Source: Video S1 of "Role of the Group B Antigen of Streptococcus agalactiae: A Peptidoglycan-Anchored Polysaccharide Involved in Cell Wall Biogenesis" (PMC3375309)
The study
The authors ask what the group B carbohydrate (GBC), a polysaccharide anchored to the peptidoglycan of the bacterial cell wall, does in S. agalactiae (group B streptococcus). They delete gbcO, a gene predicted to act at the first step of GBC synthesis, and compare the mutant with the wild-type strain and a complemented strain.

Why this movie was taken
It is the wild-type reference (strain NEM316, gbcO intact, no drug treatment mentioned) for a companion time-lapse of the deletion mutant. Living bacteria are filmed by light microscopy at 37°C. One panel; no fluorescent marker is mentioned, so no colour reports a molecule. The elapsed time is 4.5 h over 200 frames, about 80 s per frame if evenly spaced (the interval is not stated). There is no printed clock or scale bar. The growth medium for the movie and the playback direction of the file are not stated; forward play is assumed. The straight lines and bright spots in the field are not explained.

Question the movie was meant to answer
How do wild-type bacteria grow over time, and how are the cells arranged and connected to one another as they do so?

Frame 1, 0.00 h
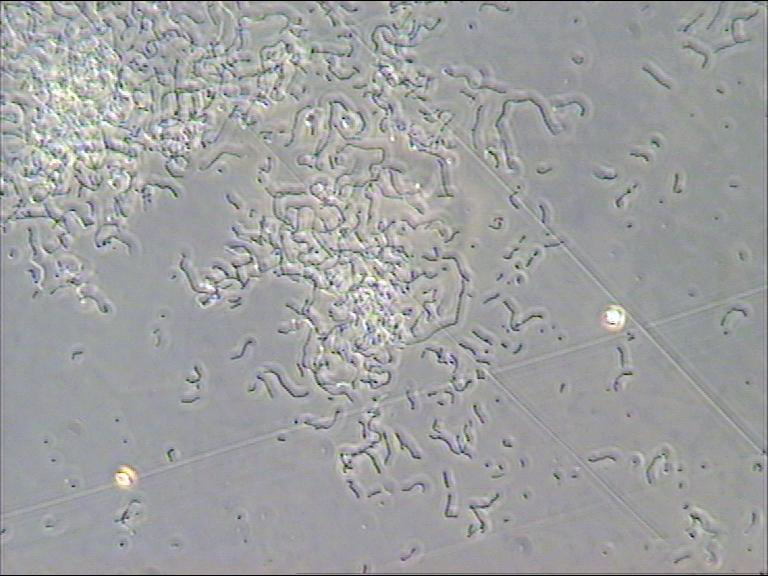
Wild-type *Streptococcus agalactiae* grows as chains of slightly elongated cocci, and this movie records how those chains behave when the group B carbohydrate is intact. In streptococci generally, each cell builds new peptidoglycan around its middle, closes a septum there and divides again in a parallel plane. Daughters therefore line up in single file and stay joined until hydrolases cut the shared septal wall, so chain length reflects the balance between division and separation. GBC is anchored to that same peptidoglycan, and GbcO is predicted to start its synthesis, probably by loading the first sugar onto a lipid carrier. This strain sets the normal pattern against which the mutant's growth and division can be judged.

The population already consists mostly of chains, seen by phase contrast as thin, dark, flexible filaments, many bent or hooked, which suits cells connected end to end by narrow junctions. Many chains are short, a few are much longer, and scattered dots are probably single cells or pairs. Chains also pile into two dense aggregates, where overlap hides individual cells, while open ground remains around them. Septa are barely resolved, and one frame cannot show whether the cells are growing yet; lengthening chains would.

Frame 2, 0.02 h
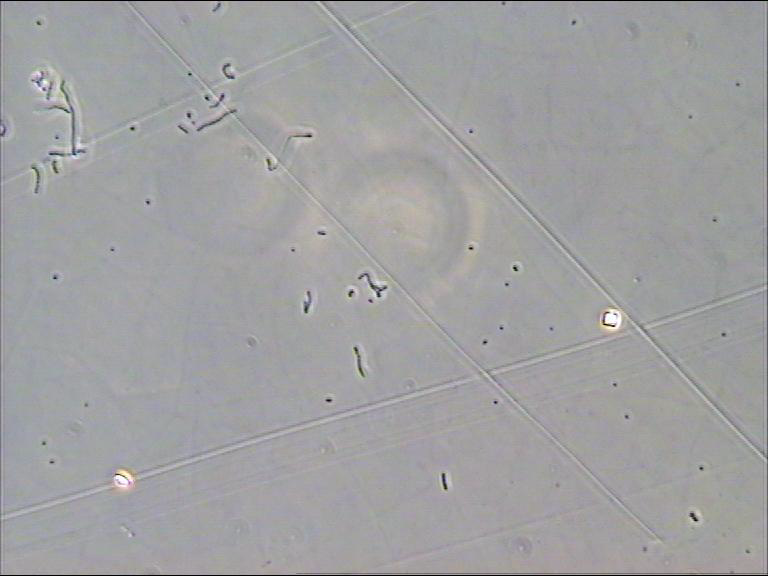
The bacteria here are a sparse founding population: a few short chains, one longer chain with others lying against it, and scattered dots that are probably single cells or pairs. The dense aggregates have gone although the fixed scratches and bright spots show the same field, and no growth process could remove them in about 80 s. Mass lysis would probably leave ghosts or debris, and none is seen. Most likely the file opens with an image from late in the growth, so the first note should not be read as the starting state; a sudden wash-off of loosely attached chains is a less likely alternative.

Several isolated chains now look beaded, as expected if successive daughters stay joined at their septa in single file. Individual cells look dark and compact, consistent with intact cytoplasm. Growth cannot be judged across this jump; these separate chains are the proper baseline, and their lengthening will show it.

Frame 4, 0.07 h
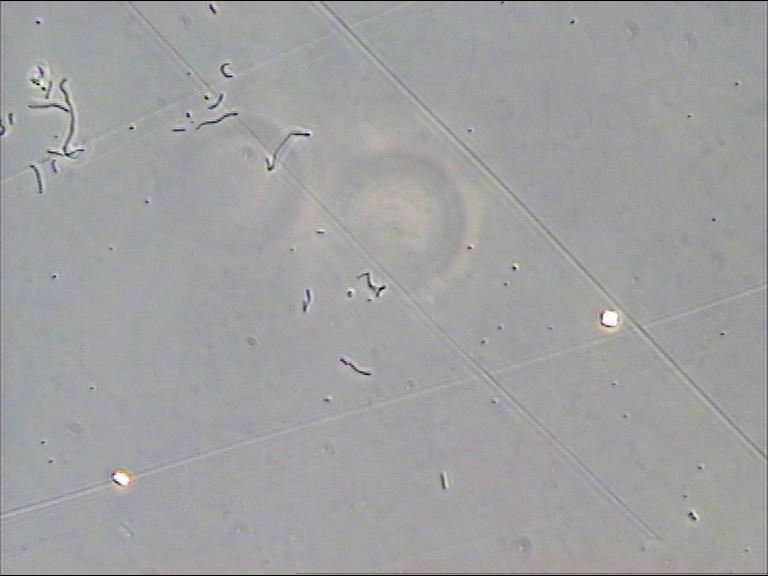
The bacteria are being jostled but not yet measurably growing. One free chain near the middle of the field swings from nearly upright to oblique in under three minutes, bending near one end on the way, yet stays in one piece. Its cells therefore remain firmly joined, with some flexibility, probably at the septal junctions. *S. agalactiae* has no flagella, so Brownian motion or slow fluid flow most likely turned it. A short chain near the upper group also reorients, while most neighbours keep their places, probably resting on or sticking to the surface.

The sharply bent chain beside that group now reads as one continuous filament, but a focus shift accounts for this better than new cells. If these cells double about every 30–40 min, as in rich medium, they would lengthen by only about 5% here, too little to see. The persisting sparse population supports treating the crowded opening image as out of sequence.

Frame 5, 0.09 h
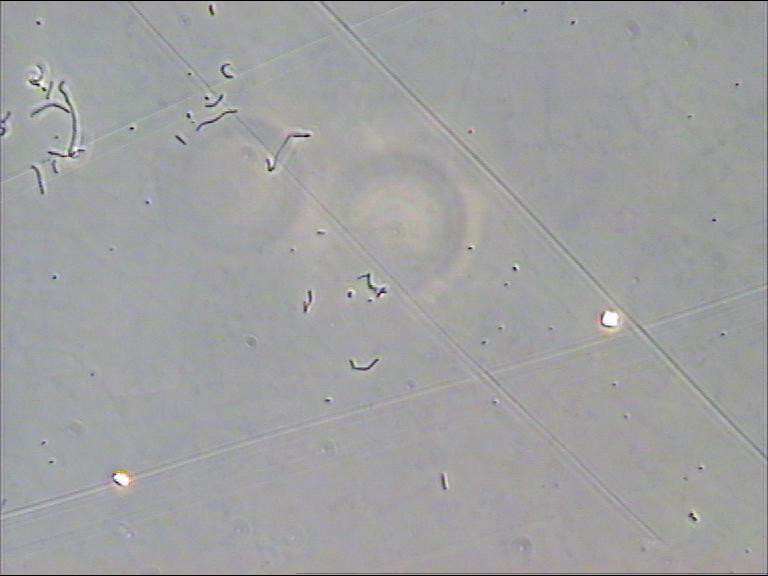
The chains are still being bent and turned by their surroundings, with no growth that can be measured in about 80 s. The free chain near the middle of the field goes from a gently kinked line to a shallow U, both ends folded up around a straighter middle, without breaking. Bending at two places suggests hinge-like junctions between stiffer runs of cells. These may be older septa, already partly split by hydrolases and held by less wall, although tilt out of the focal plane could also shape the outline.

The chain lying against the long one at upper left arches from nearly straight, while the end touching its neighbour stays put. Because streptococci normally divide in parallel planes, this is probably two chains stuck or resting together rather than a true branch. A short chain nearby also pivots as a stiff unit, while most others hold still, which fits local Brownian motion and uneven surface attachment better than a general current.

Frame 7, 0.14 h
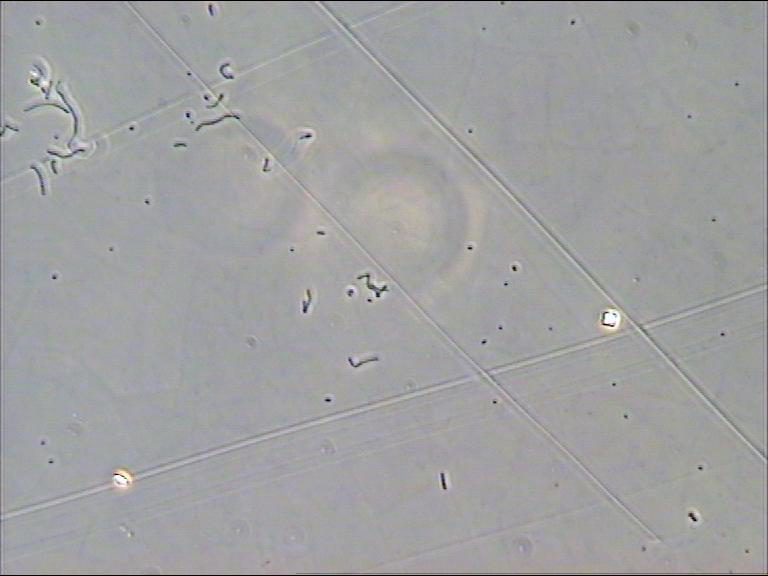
The bacteria are still being moved by their surroundings rather than visibly growing, which is expected if about 2–3 min is only a small part of a cell cycle. The sharply bent chain near the upper group keeps its two ends in place while its middle fades, leaving only a faint blurred trace between them. The field's scratches sharpen over the same interval, so the focal plane has probably shifted toward the surface. The likeliest reading is a chain held at both ends with its middle arched into the medium; lysis or breakage is less likely, though the link cannot be traced in this frame.

The free chain mid-field opens one of its two bends and keeps the other, going from a U to an L. That bend is therefore reversible, which supports flexible septal junctions, while the lasting one may be a weaker joint or a surface contact. The short chain nearby turns within the first 80 s and then holds its new angle, as stop-and-go sticking would produce.

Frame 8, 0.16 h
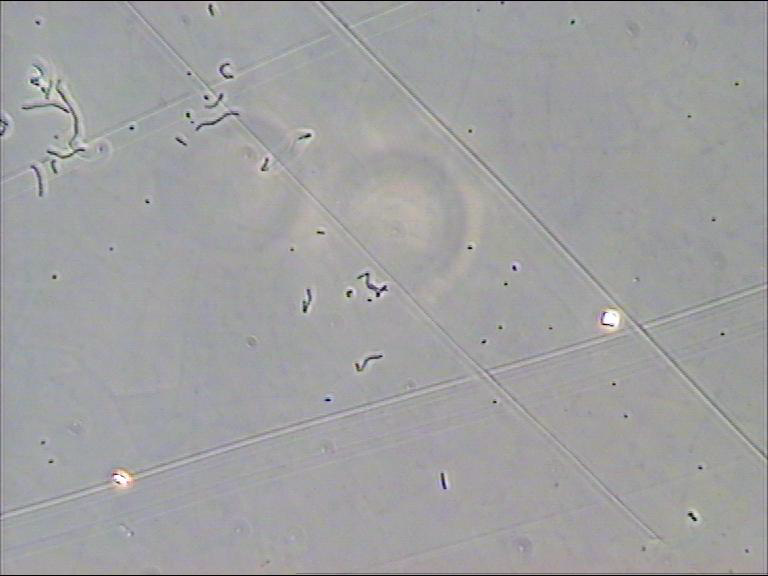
The chains still flex and pivot without measurable growth, as expected over about 80 s. The free mid-field chain keeps the hooked end it had in the L and kinks again along its longer arm, now in the opposite sense, so the U has become a zigzag. A joint that bends both ways fits loose junctions between cells better than a fixed curve in the wall, though tilt could contribute. The persistent hook remains the stiffer or more restrained point.

The short chain beside the upper group turns again as a rigid unit after its pause, which supports stop-and-go sticking. The chain touching the long one at upper left straightens while its contact end stays put, so its arch was passive bending.

The chain whose middle faded is still not traceable, and its lower end has tilted, so an unbroken link remains unproven. Most scattered dots hold position, probably stuck to the surface.

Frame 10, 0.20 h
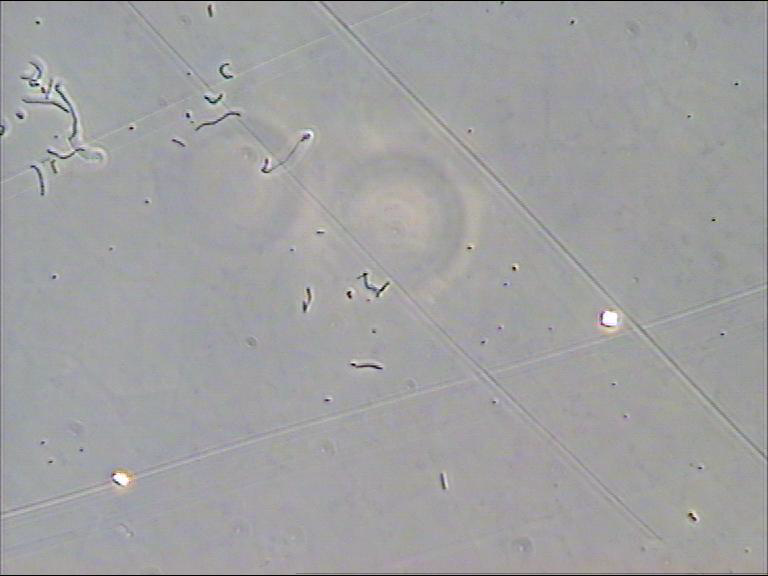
The chain that seemed to lose its middle is intact: its cells now form a traceable filament between the same two ends, near the upper group. The middle returns as the surface scratches fade, the reverse of the earlier change, so focus has probably moved back up to a chain arched into the medium. That makes lysis or breakage very unlikely and shows that the septal links held.

The free mid-field chain relaxes from a zigzag through a shallow wave to an almost straight rod, without coming apart. Its hooked end opens too, so my earlier reading of that point as stiffer or more restrained looks wrong; it was another reversible bend, probably at a loose septal junction, though tilt may exaggerate the change.

A third dot appears beside two fixed ones at lower left, then shifts. It is probably a free cell or pair drifting into focus, since a new daughter should start attached to its sister. Growth remains too small to measure over these 2–3 min.

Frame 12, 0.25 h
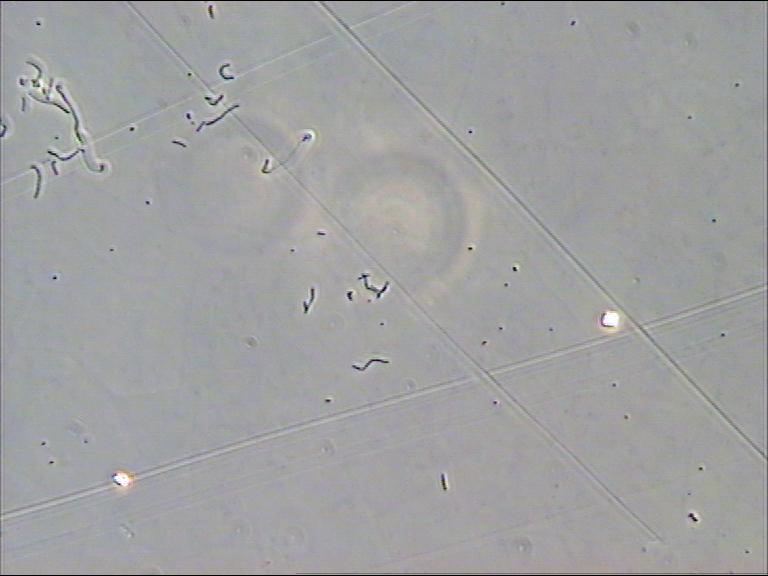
The longer chains keep swinging and refolding on their joints, still with no growth that can be separated from motion. The long upper-left chain carries a lower end raised out of focus, which swings from sideways to downward and ends in a dark hook, while its upper part barely moves. This chain is therefore probably held along part of its length, leaving a stretch of joined cells free to sweep through the medium. The chain touching it swings its far end upward around the same contact, as two chains resting together would.

The free mid-field chain refolds from a near-straight rod to a zigzag and looks about a third longer, far too much for about 3 min of growth. Tilt or hidden folding probably foreshortened it, so my earlier "straight rod" was partly a projection.

A chain in the upper group now shows a sharp step or gap near one end, either a kink or a separating septum; later frames should decide.

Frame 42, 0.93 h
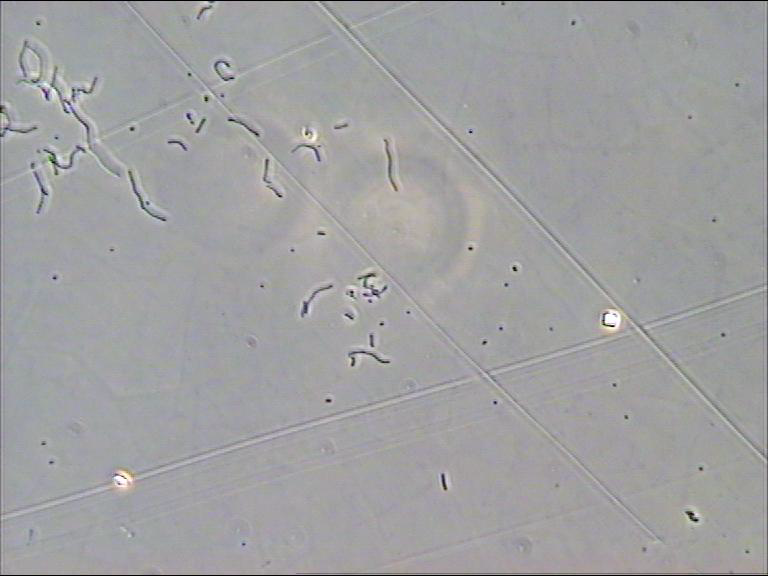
The bacteria are growing and dividing, and septum splitting is already turning long chains into separate daughters. Over about 40 min the chain left of the mid-field cluster has become about 1.7 times as long, a doubling time near 50 min, and the C-shaped chain has enlarged to a similar degree. The increase is too steady across changes of pose to be tilt alone.

Several septa part in this interval. The chain with the step separates there at about 0.27 h: its short end stays put while the longer part drifts away, so that gap was a septum being split. The folded chain beside it then opens out into the space. The arched chain breaks at about 0.34 h, leaving its lower end as a separate piece; its upper strand hangs out of focus until about 0.6 h, then comes free as the straight chain now beside the faint ring. The long upper-left chain loses its raised lower end near 0.67 h, and this fragment is the flexible chain now in open ground. Hydrolases probably weakened these junctions, and tugging by the fluid may have finished the break.

Many dots, and the isolated short rod at lower right, have not visibly grown. My earlier reading of most dots as single cells or pairs now looks doubtful; many may be debris or non-growing cells.

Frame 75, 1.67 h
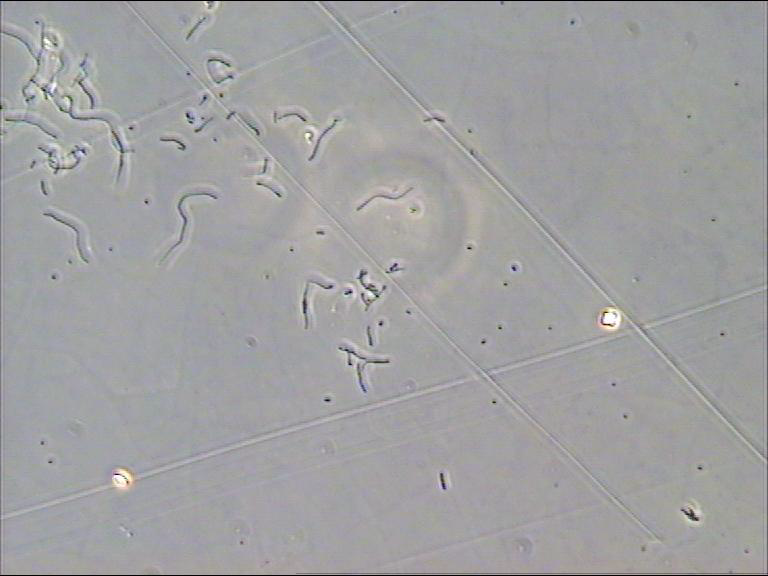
The wild-type cells keep growing and dividing, and most daughters stay in file although several more septa part. The bent chain beside the mid-field cluster has gained about half its length again in about 45 min, and the C-shaped chain is now nearly a closed loop. The long S-shaped chain in open ground bends repeatedly without breaking and becomes about 1.7 times as long. Together these suggest a doubling time near an hour, longer than the 30–40 min I assumed, unless ends are lost or foreshortened.

Separation continues alongside. The free chain below the mid-field cluster parts into two pieces near 1.1 h, the chain at the faint ring drops a short end piece near 1.3 h, and the L-shaped chain near the centre top opens a lasting gap at its old bend by about 1.4 h. Hydrolases probably finished splitting these septa.

Released pieces also make branch-like figures by contact. The long upper-left chain loses its free end near 1.1 h, and that piece then lies along its parent, so the doubled end opens into a fork and closes again. A drifting rod likewise comes to rest against the chain below the mid-field cluster.

The lower-right rod and most dots remain unchanged, so they may be debris or non-growing cells. The small lower-right clump slowly enlarges and spreads short arms, and a dot near the C-shaped chain elongates, so those cells are alive.

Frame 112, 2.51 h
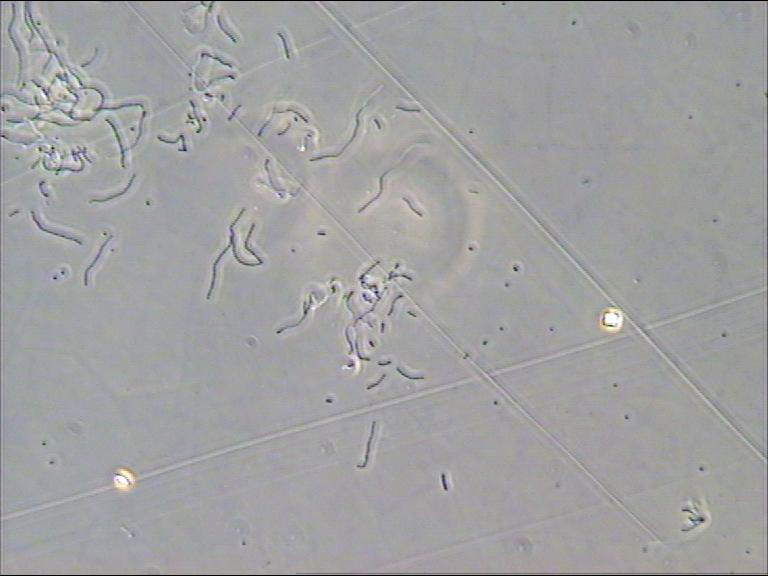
The cells keep doubling, and septum splitting now turns more of that growth into new chains rather than only longer ones. The long S-shaped chain parts near 1.9 h into unequal pieces, roughly three to two in length. The longer one has folded into a sharp hook and the shorter one lies straight beside it. Both have gone on growing, and together they now measure about one and a half times the S-shaped chain of 50 min ago. The chain to its left parts in the same way near 1.8 h, giving two separate rods.

Other junctions hold: the chain above the mid-field cluster and the one inside the faint ring are roughly 1.6–1.8 times as long and still continuous, supporting a doubling time near an hour or slightly more. Separation is therefore uneven between septa, perhaps reflecting their age or local hydrolase activity.

Retained and nearby daughters thicken the upper-left and mid-field clusters. The short chains of the small lower-right clump lengthen, and one swings out to its side near 2.0 h, so its growth is simply easier to see. The nearby isolated rod still does not grow.

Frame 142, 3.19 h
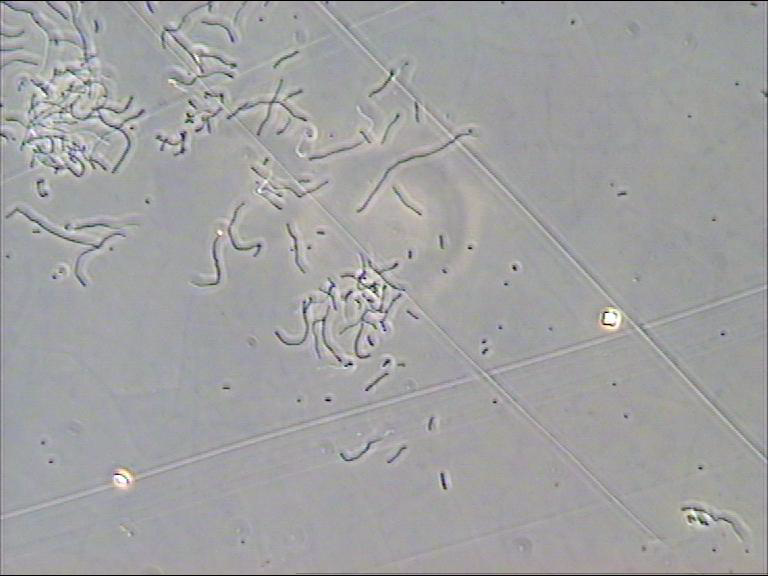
The wild-type cells keep dividing while septum splitting holds most free chains to moderate lengths, so growth now yields more chains as well as longer ones. The chain inside the faint ring is about 1.4 times as long after 40 min and still continuous, which suggests a doubling time of somewhat more than an hour. Both daughters of the S-shaped chain first lengthen by about a third. The hooked one then loses its far arm near 2.9 h and a second end piece near 3.1 h, and each stays separate as it changes pose. Its net length therefore hides its growth. Near the long rod below the mid-field cluster, a drifting chain breaks into two short pieces at about 3.0 h, while the rod itself stays whole and lengthens a little. Other short cells or pairs in open ground could be such released daughters.

At left, three formerly separate chains now touch in a forked figure that persists while their arms shift. This is contact between chains, not branching, and suggests how daughters and neighbours build the thickening clusters. The lower-right clump now extends a long chain, while the isolated rod remains unchanged.

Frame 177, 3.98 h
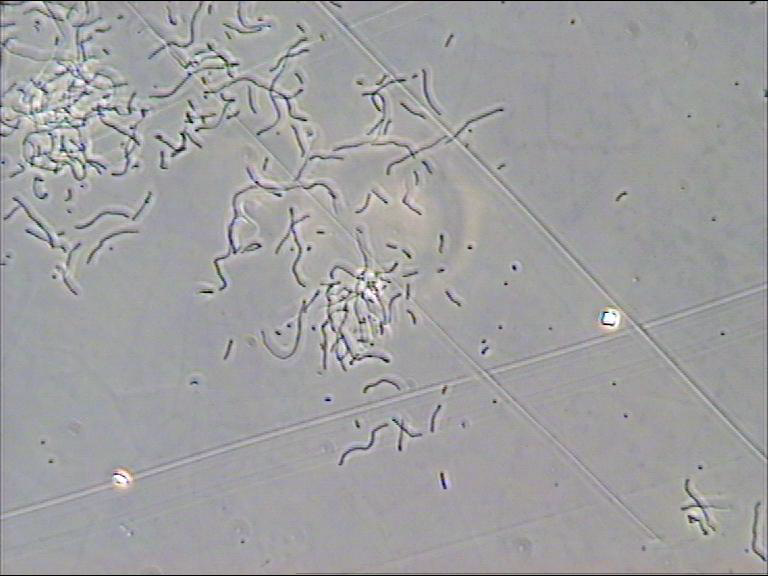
The wild-type cells are still multiplying, and septum splitting now largely offsets chain lengthening in open ground. The forked figure at left comes apart in steps: its long left arm breaks near 3.4 h, and two chains on its other side part near 3.7 and 3.8 h, leaving clear gaps. The figure was therefore chains in contact, and continuous cells within them have since been cut apart.

The long chain beside the faint ring breaks near its middle at about 3.35 h. The half still inside the ring separates at two septa within about 80 s near 3.7 h, giving several short rods. The other half parts near 3.8 h, and its two pieces now lie end to end, so they look like one chain. Such closely spaced separations suggest that septa of similar age ripen together, though this is a guess. A short chain left of the mid-field cluster turns freely and stiffly, as a released daughter would.

Other cells stay linked: the chains below the mid-field cluster have lengthened, and two now cross. The daughters of the S-shaped chain lie against neighbours in a longer line, by contact and overlap, since separated cocci should not rejoin; at its lower end a rod is just coming free. Both main clusters are denser, approaching the crowded opening image and supporting its late origin. The isolated rod still does not grow.

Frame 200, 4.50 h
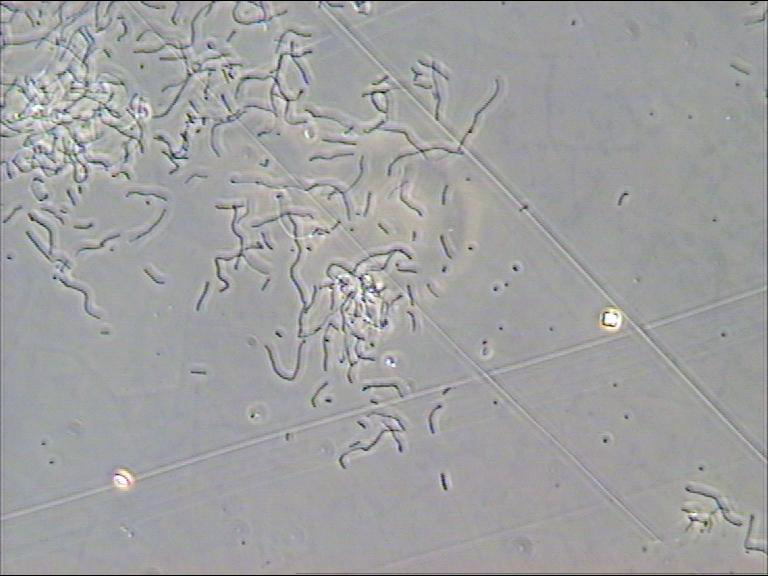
The wild-type cells are still dividing as the movie ends, and septum splitting keeps turning part of that growth into short free chains. Over this half hour, more short, stiff pieces of a few cells appear left of the mid-field cluster. They shift and turn freely, probably as released daughters, though some may have drifted in.

The rod at the lower end of the long line above that cluster now swings to and fro as a stiff piece. Its gap persists through most changes of pose, and it had formed the line's continuous foot before, so a newly cut septum explains it better than overlap. The two pieces of the chain that crosses the scratch swing independently about their neighbouring ends, with a clear gap in several poses. At the close they meet at a sharp corner, which is contact between two chains rather than a bend in one.

The upper-left and lower-right clusters spread further, with no obvious mass lysis or slowing, while the isolated rod remains unchanged. This crowding fits the opening image being a late one. With GBC intact, cells therefore stay in flexible single files, and branch-like figures are best explained by contact.

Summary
Wild-type *S. agalactiae* grows as chains because daughters formed at successive septa stay joined until their shared wall is cut, probably by hydrolases. A chain's length therefore reflects division against separation. The crowded 0.00 h image is denser than even the 4.50 h frame, so it is out of sequence and probably comes from after the displayed run.

From 0.02 to 0.25 h, a sparse set of chains bends and pivots passively, with little growth visible from note to note. By 0.93 h the chain left of the mid-field cluster is about 1.7 times as long as at 0.25 h, and later lengthening suggests a doubling time of roughly 50–80 min, with tilt and lost ends as sources of error. Separation starts early: several chains part between 0.27 and 0.68 h, and the fragments become the free chains followed later. The S-shaped fragment nearly doubles and then parts near 1.9 h, and one of its daughters is cut again near 2.9 and 3.1 h. The ring chain breaks repeatedly from 3.35 h, so separation holds free chains to moderate lengths. Daughters and neighbours thicken the clusters through 4.50 h, with no obvious slowing or mass lysis, while many dots and one rod never visibly grow.

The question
The movie answers this partly. Growth and general arrangement are clear: comparing 0.09 and 0.25 h with 2.51 and 4.50 h shows sparse chains becoming a dense population of flexible, single-file chains, both free and entangled. Repeated bending without breakage shows that cells are firmly linked, and breaks followed by independent drift, from 0.27 h onward, show that some links are later cut. Forked figures come from contact: their arms slide, part and drift away separately.

Septa, wall structure and division planes are barely resolved, and overlap hides lineages in clusters, so hydrolase action is inferred. In the companion mutant movie, cells stay in compact clumps, and one isolated chain becomes about five times as long in 4 h with no visible released piece. That fits published work in which loss of GBC misplaces septa and the hydrolase PcsB and gives very long chains [PMC4931226]. The role of GBC still requires the complemented strain.

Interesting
1. Septa separate unevenly: after losing a short end near 1.3 h, the ring chain lengthens for about 2 h without a visible break, while the S-shaped chain and its daughters are cut three times between 1.9 and 3.1 h. Septal age or local hydrolase activity could decide which. Unevenness is fairly certain, its cause a guess. Test it by tracking septa of known age with pulse-labelled peptidoglycan and in hydrolase mutants.

2. Separation can come in bursts: half of the ring chain is whole at 3.66 h and in three pieces about 80 s later. Septa of similar age may ripen together, or one break may load the next. The burst is fairly certain, though gaps could have opened unseen before the pieces moved apart; its cause is unknown. Test with faster, higher-resolution imaging of labelled septa.

3. The isolated rod and many dots stay unchanged from 0.09 to 4.50 h while neighbours multiply. They could be dormant cells, dead cells or debris. Lack of visible growth is fairly certain; their identity is unknown. Test with viability dyes, a labelled D-amino acid and fresh medium.

